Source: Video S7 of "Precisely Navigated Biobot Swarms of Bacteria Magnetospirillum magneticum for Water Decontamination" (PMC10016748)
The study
The authors grow M. magneticum strain AMB-1, which makes magnetite crystals (magnetosomes) inside the cell, place the bacteria in a custom rotating magnetic field, film their motion in different waters, and test them for pesticide removal.

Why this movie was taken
It belongs to the motion-control tests. Live, unlabelled AMB-1 cells are filmed on an inverted Nikon Eclipse Ts2 microscope (100×) between two pairs of coils, while an operator sets the field direction by joystick (manual mode). There is no fluorescence; the coloured outlines and lines (yellow, blue) appear to be overlays from the tracking software (NIS Elements), marking a tracked object and its path. The movie may join several separate recordings. The liquid, field settings and frame interval are not stated for this movie, and no clock is printed. Scale bar 10 µm.

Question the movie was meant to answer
What path does a tracked bacterium follow while the field direction is changed by hand, and how do other objects in view move meanwhile?

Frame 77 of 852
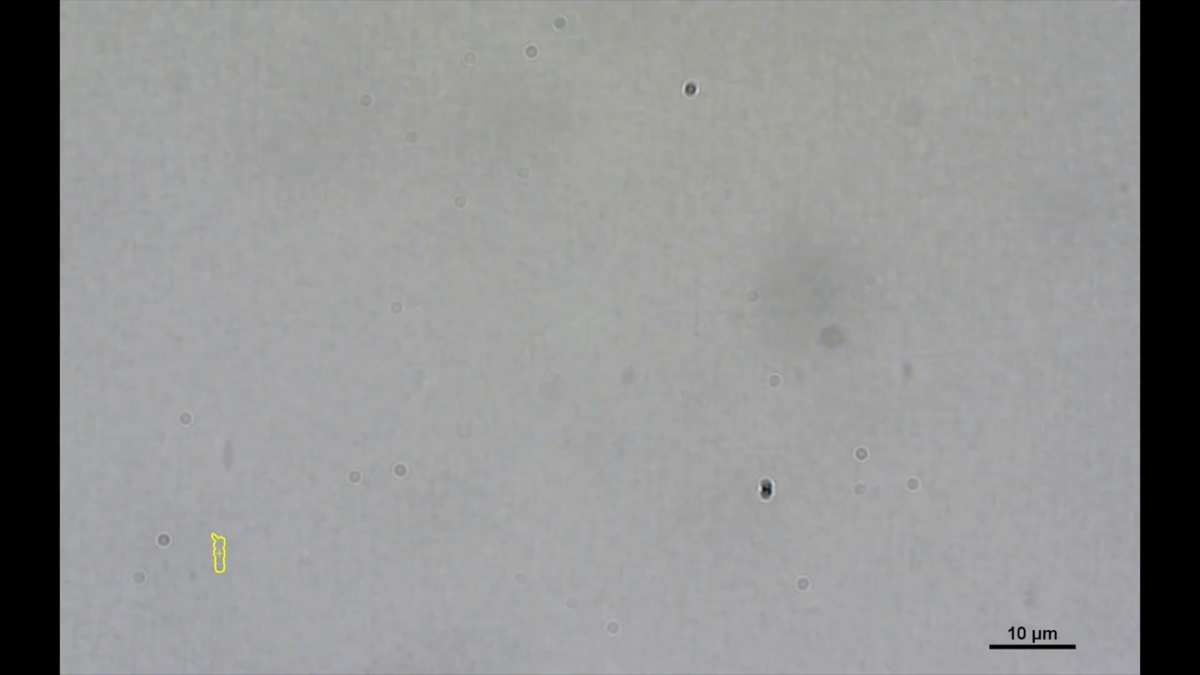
An AMB-1 bacterium carries its own compass and its own motor. In this species, known from other work, magnetite crystals in membrane-bound magnetosomes are lined up along the cell with the help of MamK filaments, in several separate stretches rather than one chain (PMC5550748), so the whole cell acts as a magnetic dipole. A field turns that dipole, and the stiff cell with it. A roughly uniform field exerts torque but almost no pull, so forward travel must come from the rotary flagella, one at each pole, driven by ion flow across the membrane. Swapping the leading pole lets a cell reverse without turning around. The joystick test therefore asks whether magnetic steering and flagellar thrust together bend a swimming path, and whether other objects turn or travel too.

At this moment the outline, roughly 4 µm long, encloses no visible cell, so it probably marks where tracking will begin. The likeliest candidate is a faint rod of similar length about 9 µm away, lying along the same axis. Several small bodies elsewhere look elongated roughly the same way, which would suggest alignment by a field, though a still view is weak evidence. Many small round rings show no long axis and may not be cells at all. One frame cannot show which bodies swim.

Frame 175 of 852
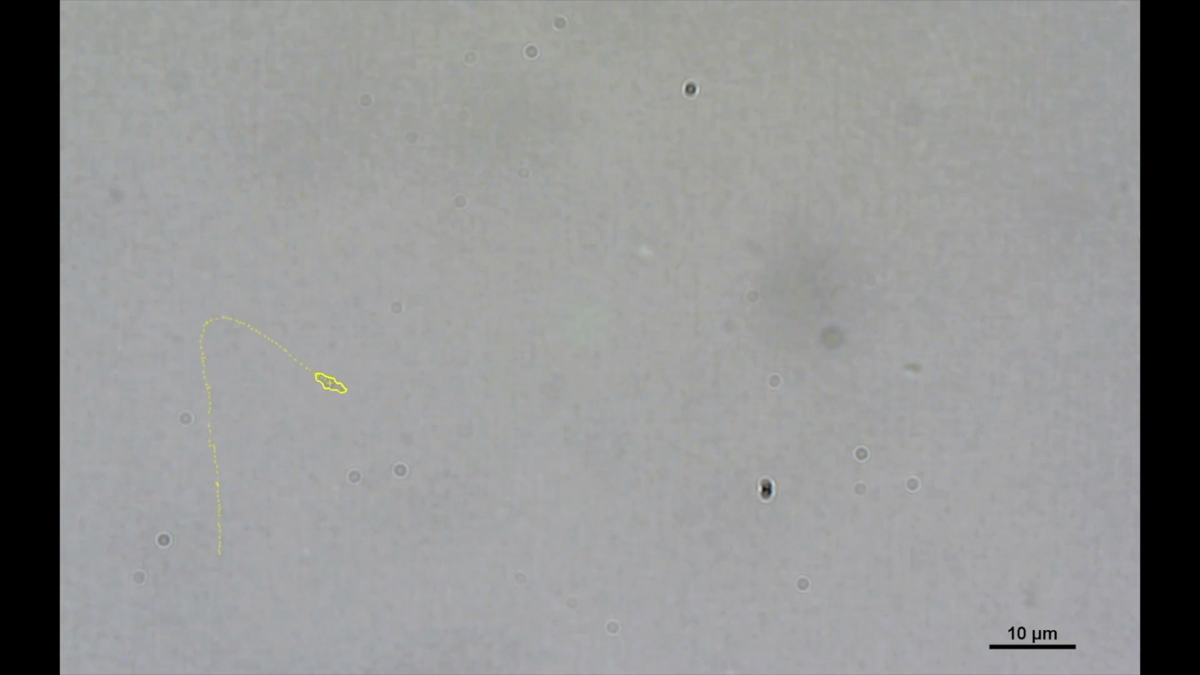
The AMB-1 cell is first turned end for end and then steered, while its flagella keep driving. The outline is still empty until about frame 113, and the faint rod is the cell: it swims about 13 µm along its own axis past the outline, lies crosswise near frame 105, and comes back into the outline on the opposite heading, a hairpin about 4 µm wide. At least three other swimmers double back at about the same time, so the field was probably flipped. In AMB-1, a reversed field normally produces such a U-turn (PMC6056624).

The cell then runs about 26 µm nearly straight, bends through about 130° within a few micrometres, and runs another 15 µm. Its body stays roughly tangent to the path and its pace changes little through the bend, which fits torque on the magnetosome chain re-aiming the cell while the flagella push; a polar reversal would send it back along its track. Untracked swimmers take nearly parallel routes at similar pace, and a small elongated body across the field swings its axis without travelling, as expected of a magnetic cell that is non-swimming or tethered. Fluid carrying everything along would not readily turn that one in place. The round rings have not moved, so they say nothing about flow.

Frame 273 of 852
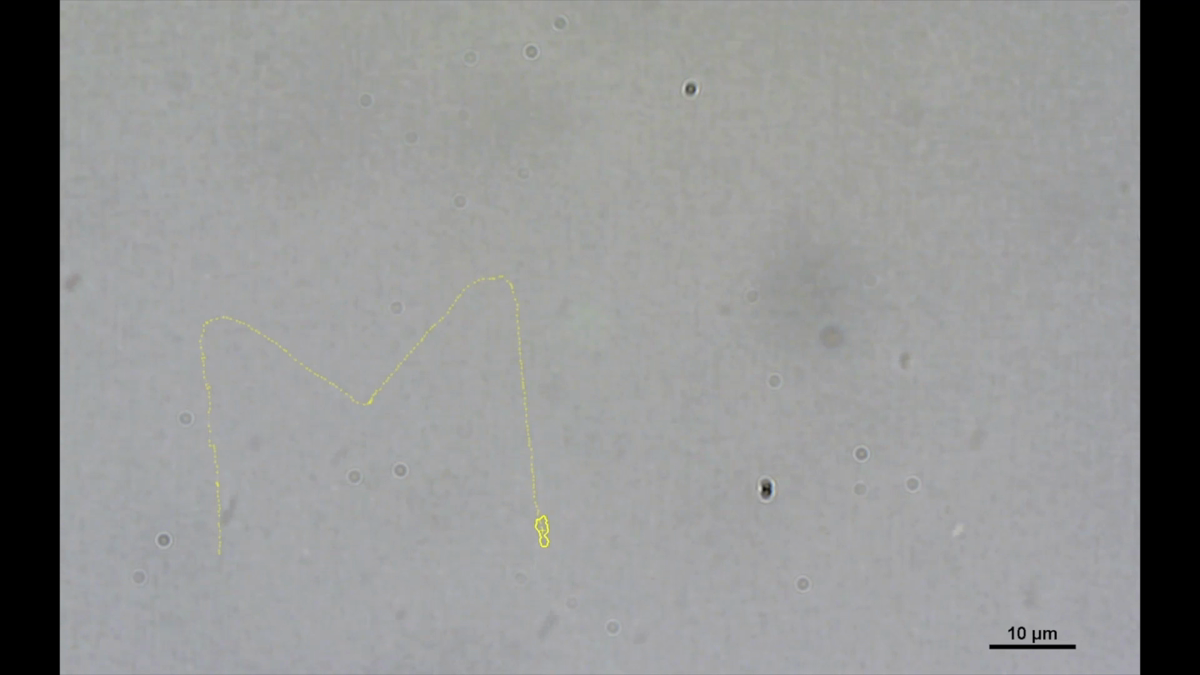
The AMB-1 cell keeps swimming while its magnetic dipole is re-aimed twice more, and its path now traces an M. It first turns about 80° at a tight corner, where its pace falls briefly to about a third and its track points bunch, so it probably pivots almost on the spot. The next turn, about 130°, is rounder and costs little speed, and a straight run of nearly 30 µm follows. A field that swings faster than the cell covers ground would give a sharp corner and a slower one an arc, although a brief drop in flagellar thrust could also explain the bunching.

Other free swimmers share these headings: one far across the field makes the same turn into the last leg, and several more, including a longer faint rod, swim parallel to it. The small elongated body across the field again swings its axis and stays put.

The outline freezes at about frame 259, but a rod at once slides out of its leading end, swims on about 10 µm along the same line and begins to tilt together with the faint rod. Tracking therefore stopped while this cell's motors kept running.

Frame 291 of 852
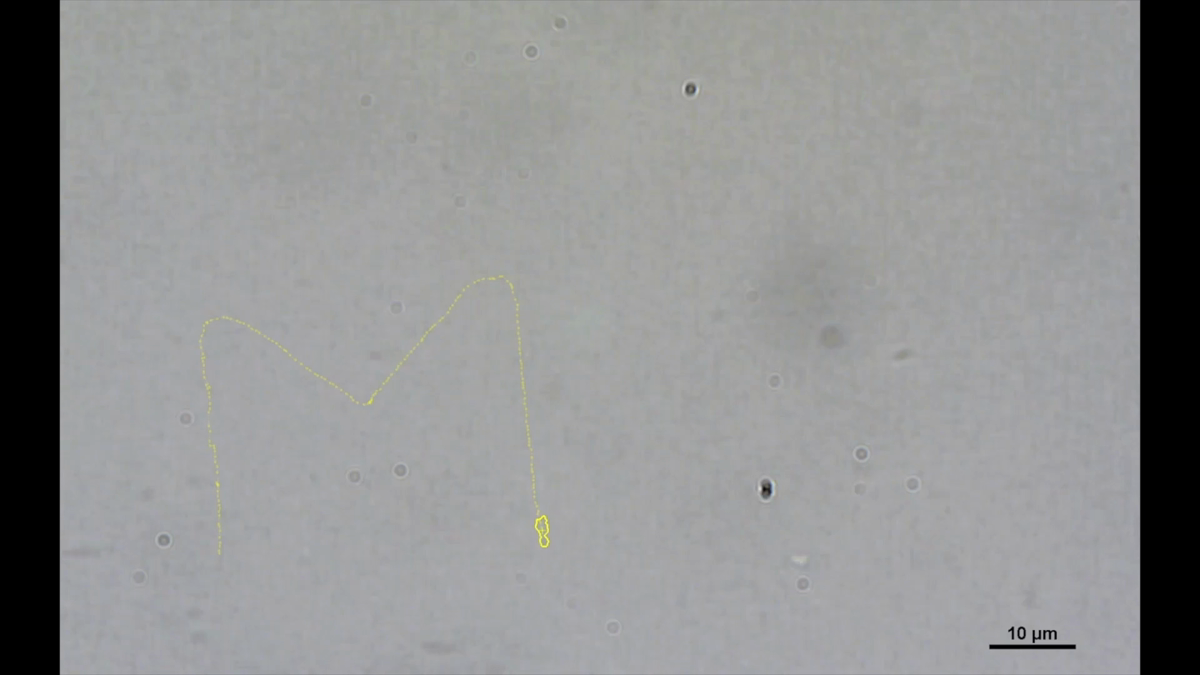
The free AMB-1 cells answer another change of field heading together. At least eight bodies, including the formerly tracked cell that left its frozen outline, swing from the last leg's axis to one nearly perpendicular to it, most of the turn coming early, and swim off side by side. The long faint rod near the start of the track covers about 17 µm and the formerly tracked cell about 13 µm, each ending along its own axis. A bright body across the field goes the same way, and the small elongated body rotates to the same axis without travelling.

A shared torque on their magnetosome chains probably sets the heading, while flagella supply the travel. Drift in the fluid could carry several bodies together, but would not readily explain why the fixed one rotates too, or why one small swimmer crosses above the track on a steady oblique course and never joins the turn. That cell is clearly moving, so it may be weakly magnetic or swimming at another depth; the movie cannot say which.

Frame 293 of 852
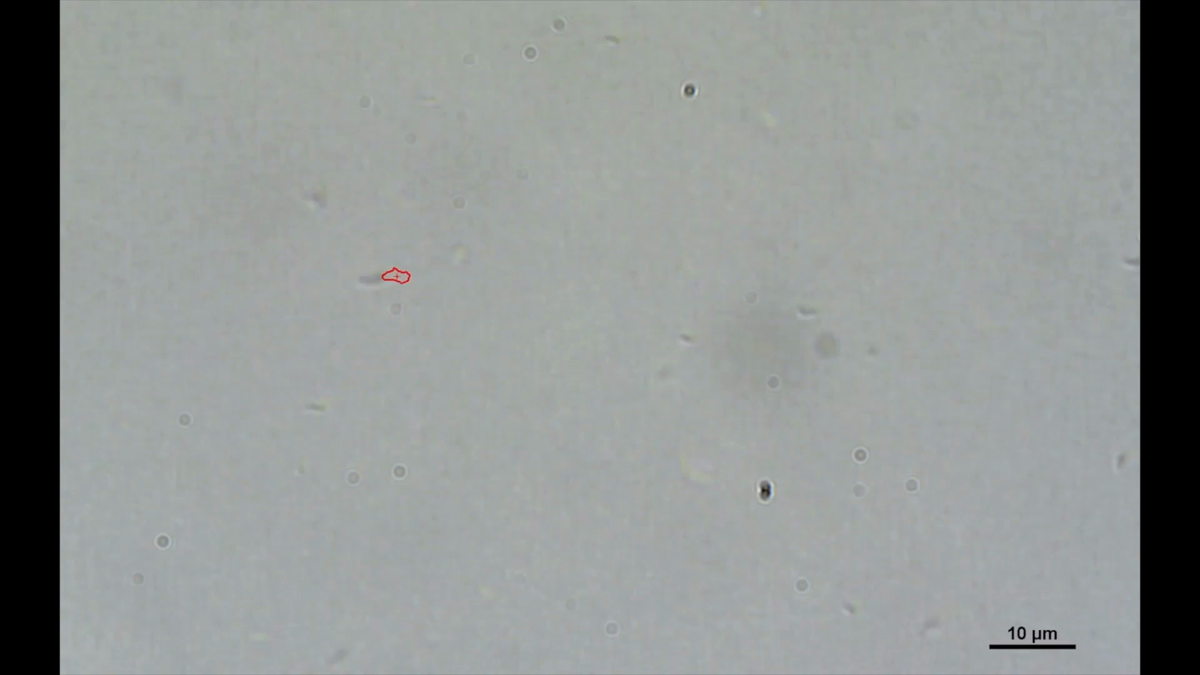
A different population of AMB-1 now fills the view, so this is a new recording and not something the earlier cells did: roughly a dozen bodies appear within a single frame, far too fast for swimming or division. The new outline, about 3 µm long, is empty and sits end to end with a single rod of similar size, probably the cell about to be tracked. That axis is roughly shared by several separate rods, as expected if the field is orienting their magnetosome chains, but others lie oblique or steep. These may be weakly magnetic, stuck, or still turning. No path is drawn, so thrust cannot yet be judged.

The small round rings recur in the same places despite the change of cells. They are therefore very probably specks in the optics, not debris or cells in the sample, and so say nothing about flow.

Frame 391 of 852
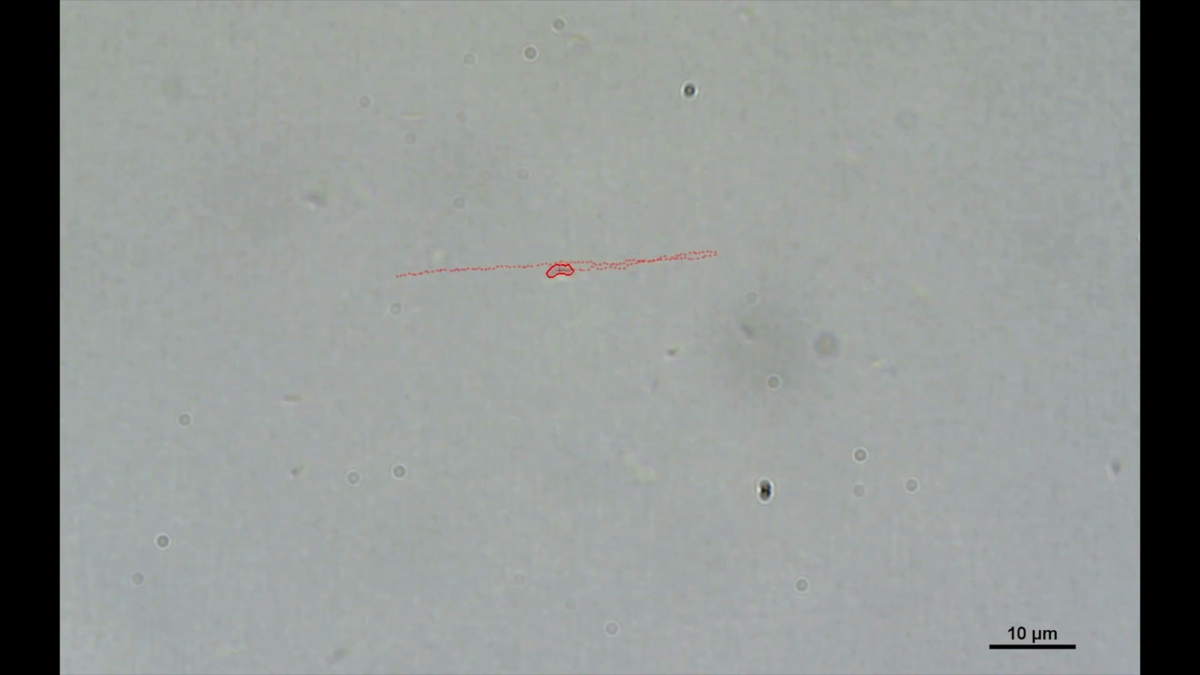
The newly tracked AMB-1 cell swims out and is then probably sent back by a flipped field, because other cells turn with it. It swims about 37 µm almost straight along its long axis, then doubles back for about 18 µm, staying within roughly 1 µm of its outbound line and regaining full pace within a few frames. At the turning point, about frames 361–365, its outline is briefly short and steep, as if the body were swinging round.

A slower, pale neighbour far from the track swims about 6 µm in the same direction, comes about in the same few frames, looking round or steep as it turns, and goes back about 5 µm. A rod that barely travels swings through the perpendicular and returns to its axis, as in a half-turn. Three cells acting within a few frames point to a shared torque on their magnetosome chains. A spontaneous swap of leading pole, which AMB-1 also makes and which leaves the body aligned, would not explain that timing or the rod's swing.

Not every body obeys. Some rods only wobble or drift slowly, and one dark body swims about 25 µm almost at right angles to the tracked cell's outbound run.

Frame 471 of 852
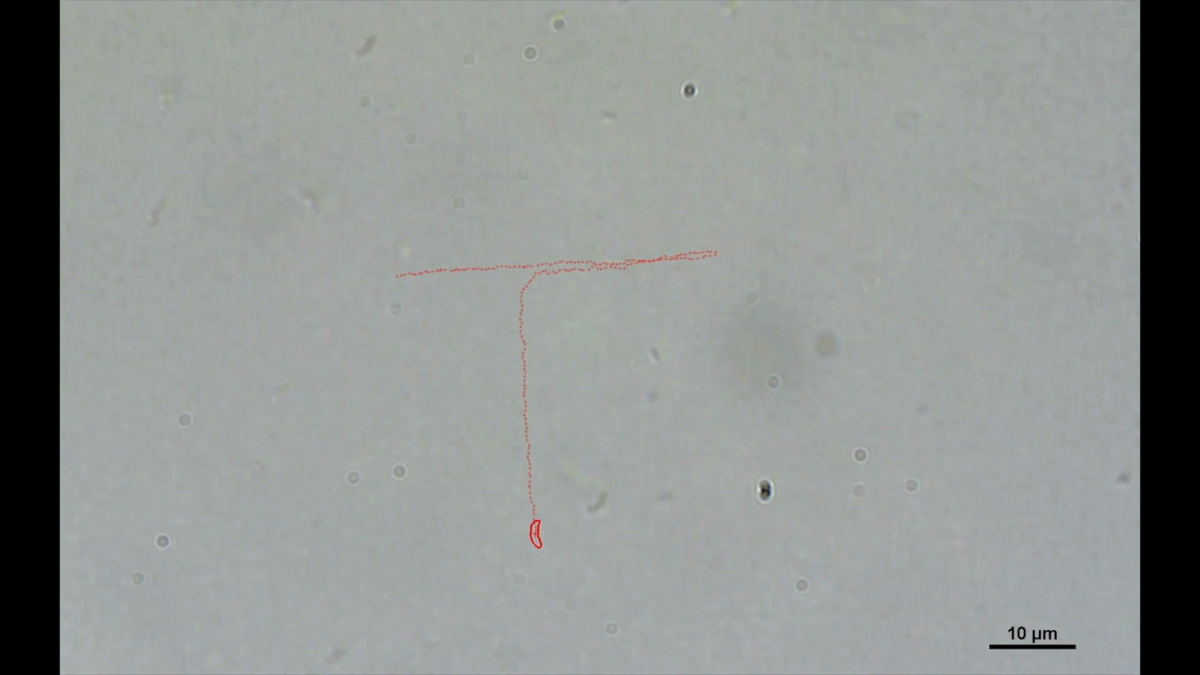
The tracked AMB-1 cell is now steered through a corner, and its path becomes a T. It rounds roughly 90° within about 3 µm, then swims some 28 µm almost straight, with its body along the new leg from early on. It covers about 8 µm in each sixth of this interval until tracking stops, through the bend and after, so the flagella probably keep driving while torque on the magnetosome chain re-aims the cell.

The pale swimmer makes the same turn and goes about 8 µm the same way, so it draws a smaller T of its own. The rod that barely travels swings about 90° to the new axis in the same few frames and holds it, and two rods come in from the top edge swimming parallel. Alignment is still incomplete: some rods stay oblique, and one dark body swims about 20 µm in nearly the opposite direction, which may reflect opposite swimming polarity or a weak response.

The outline freezes at about frame 445. The cell slides out of it, turns sharply and swims off obliquely at its earlier pace; the pale swimmer and the near-stationary rod turn at the same time, so its motors never stopped and the field had probably been moved again.

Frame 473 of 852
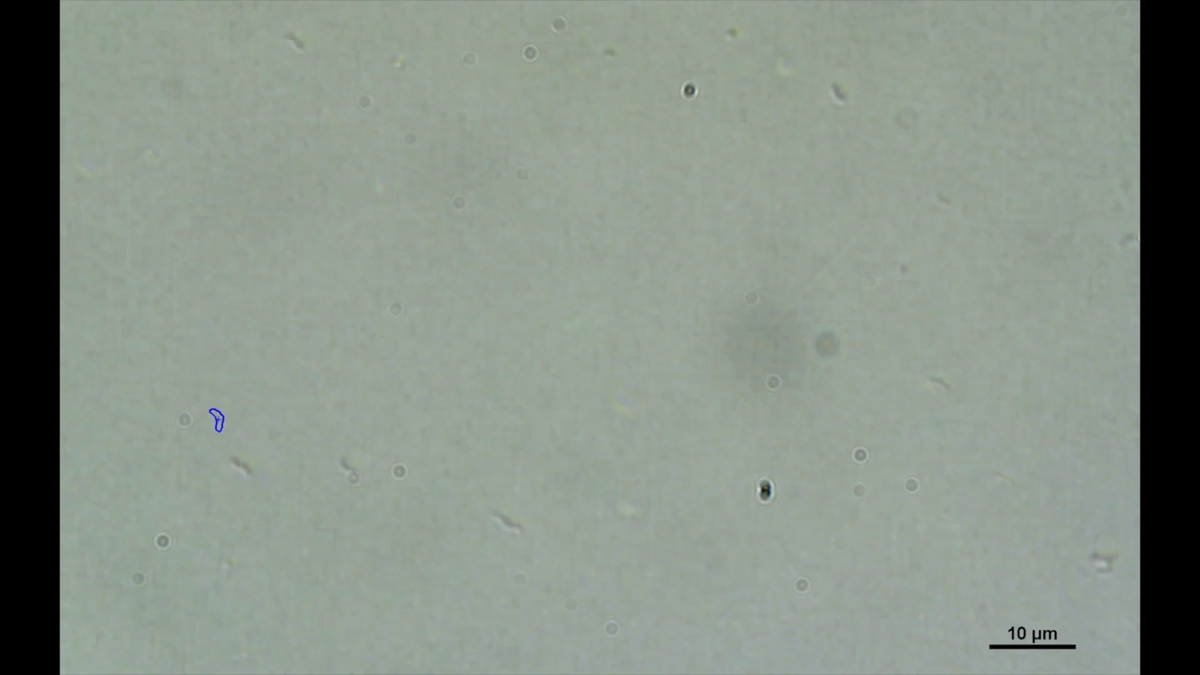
A third set of AMB-1 cells is now in view, so this is another new recording and not a response of the earlier swimmers: the old track is gone and many rods appear at once, far faster than swimming allows. Most of the clear rods, spread across the whole field, lie along a similar oblique axis, within a few tens of degrees of each other. This is tighter agreement than at the start of the second recording, and fits a shared torque on their magnetosome chains. The remaining scatter could reflect weak dipoles, thermal wobble or cells still turning. Flow could also line up rods, and a still view cannot exclude it.

The new outline, about 3 µm long and bent, encloses no visible cell, so its bend says nothing about AMB-1's helical body; the nearest rod, about 6 µm away, may be the cell about to be tracked. No path is drawn, so its thrust is unknown. The small round rings again keep their places through the change of cells, strengthening the view that they are specks in the optics.

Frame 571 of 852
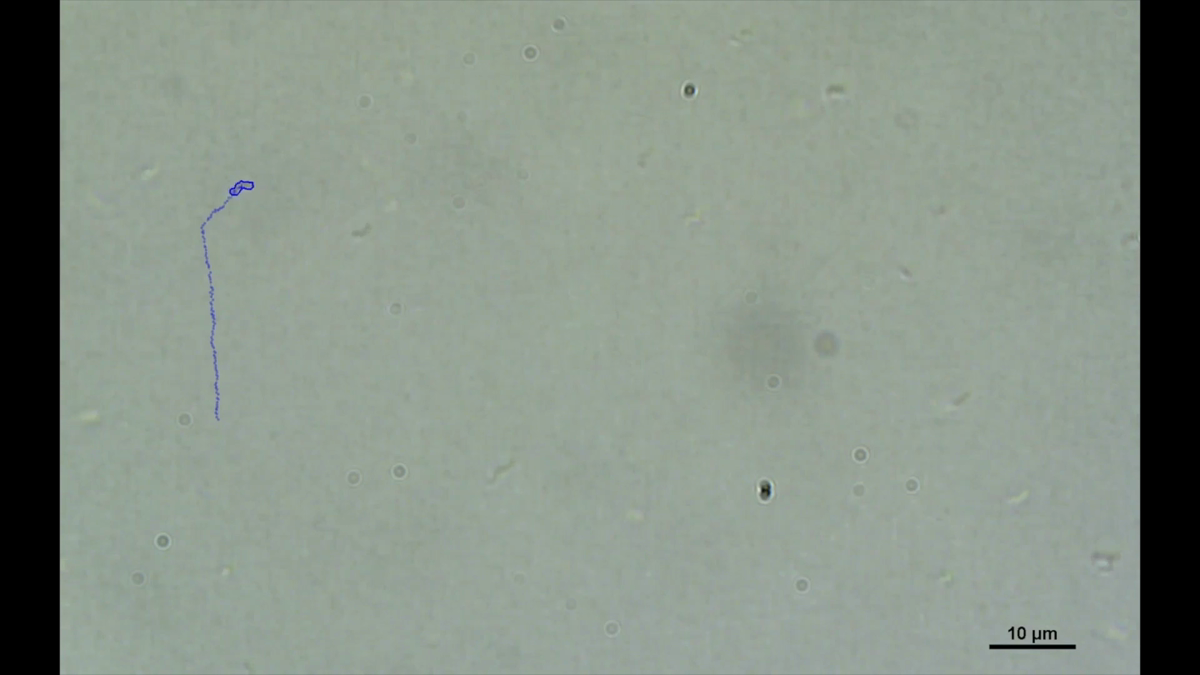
Several AMB-1 cells now answer one field command, each with its own motor output and, in one case, its own direction. They first rotate together from the shared oblique axis to a steep one, the rod beside the outline entering it. The tracked cell then swims about 22 µm nearly straight along its axis, turns roughly 50° and runs another 7 µm, at nearly steady pace. An untracked neighbour about 13 µm away swims a parallel path at similar speed and bends the same way at about the same time. A larger rod turns in the same sense but advances only about 6 µm.

One small dark cell far across the field does the opposite. It swims at about half the tracked cell's speed on a heading close to 180° away, and bends in the same rotational sense when the tracked cell bends. A likely explanation is that the field aligns it equally well, but its other pole leads relative to its dipole. Shared flow could not carry cells in opposite directions at once. Torque on the magnetosome chains thus probably sets the axis in all of them, while flagellar thrust decides how far, and which way along it, each goes.

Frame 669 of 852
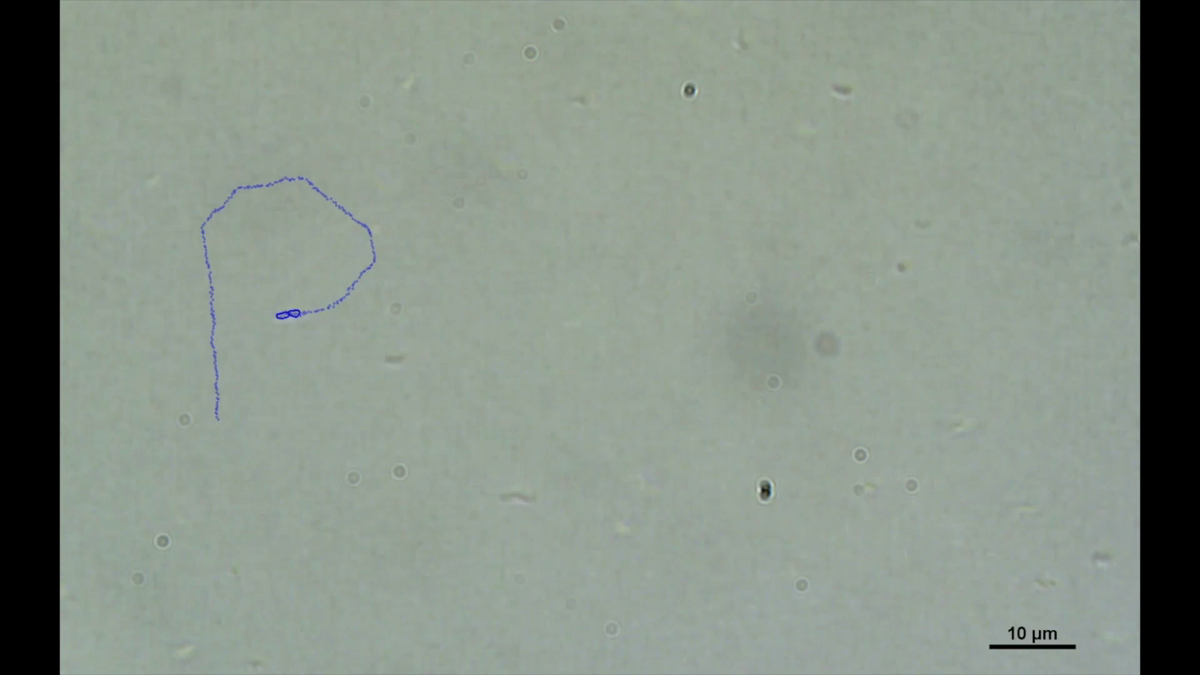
The field heading is now probably being stepped around clockwise, and the tracked AMB-1 cell follows with its motors running throughout. It swims about 33 µm through roughly 220° of turning, closing the path into a P, with its long axis mostly near the path. Its pace stays almost constant, 5 to 6 µm in each sixth of the interval. The curve is largely a chain of short straight legs joined by bends of about 40–50°, as expected if the joystick moves in steps and torque on the magnetosome chain re-aims the cell quickly after each one. It never backtracks, so one pole probably leads all the way.

The swimming neighbour draws nearly the same hook at similar speed. The larger, wavy rod turns through the same axes and creeps along the same sequence of headings at roughly a sixth of the tracked cell's speed, so it is probably a weak swimmer rather than a drifting body. The cell of opposite direction also curves clockwise, about 16 µm, its heading staying roughly opposite to the tracked cell's. Some nearly stationary bodies shift slowly, so a weak flow may exist, but it is far slower than the swimming and cannot produce opposite headings.

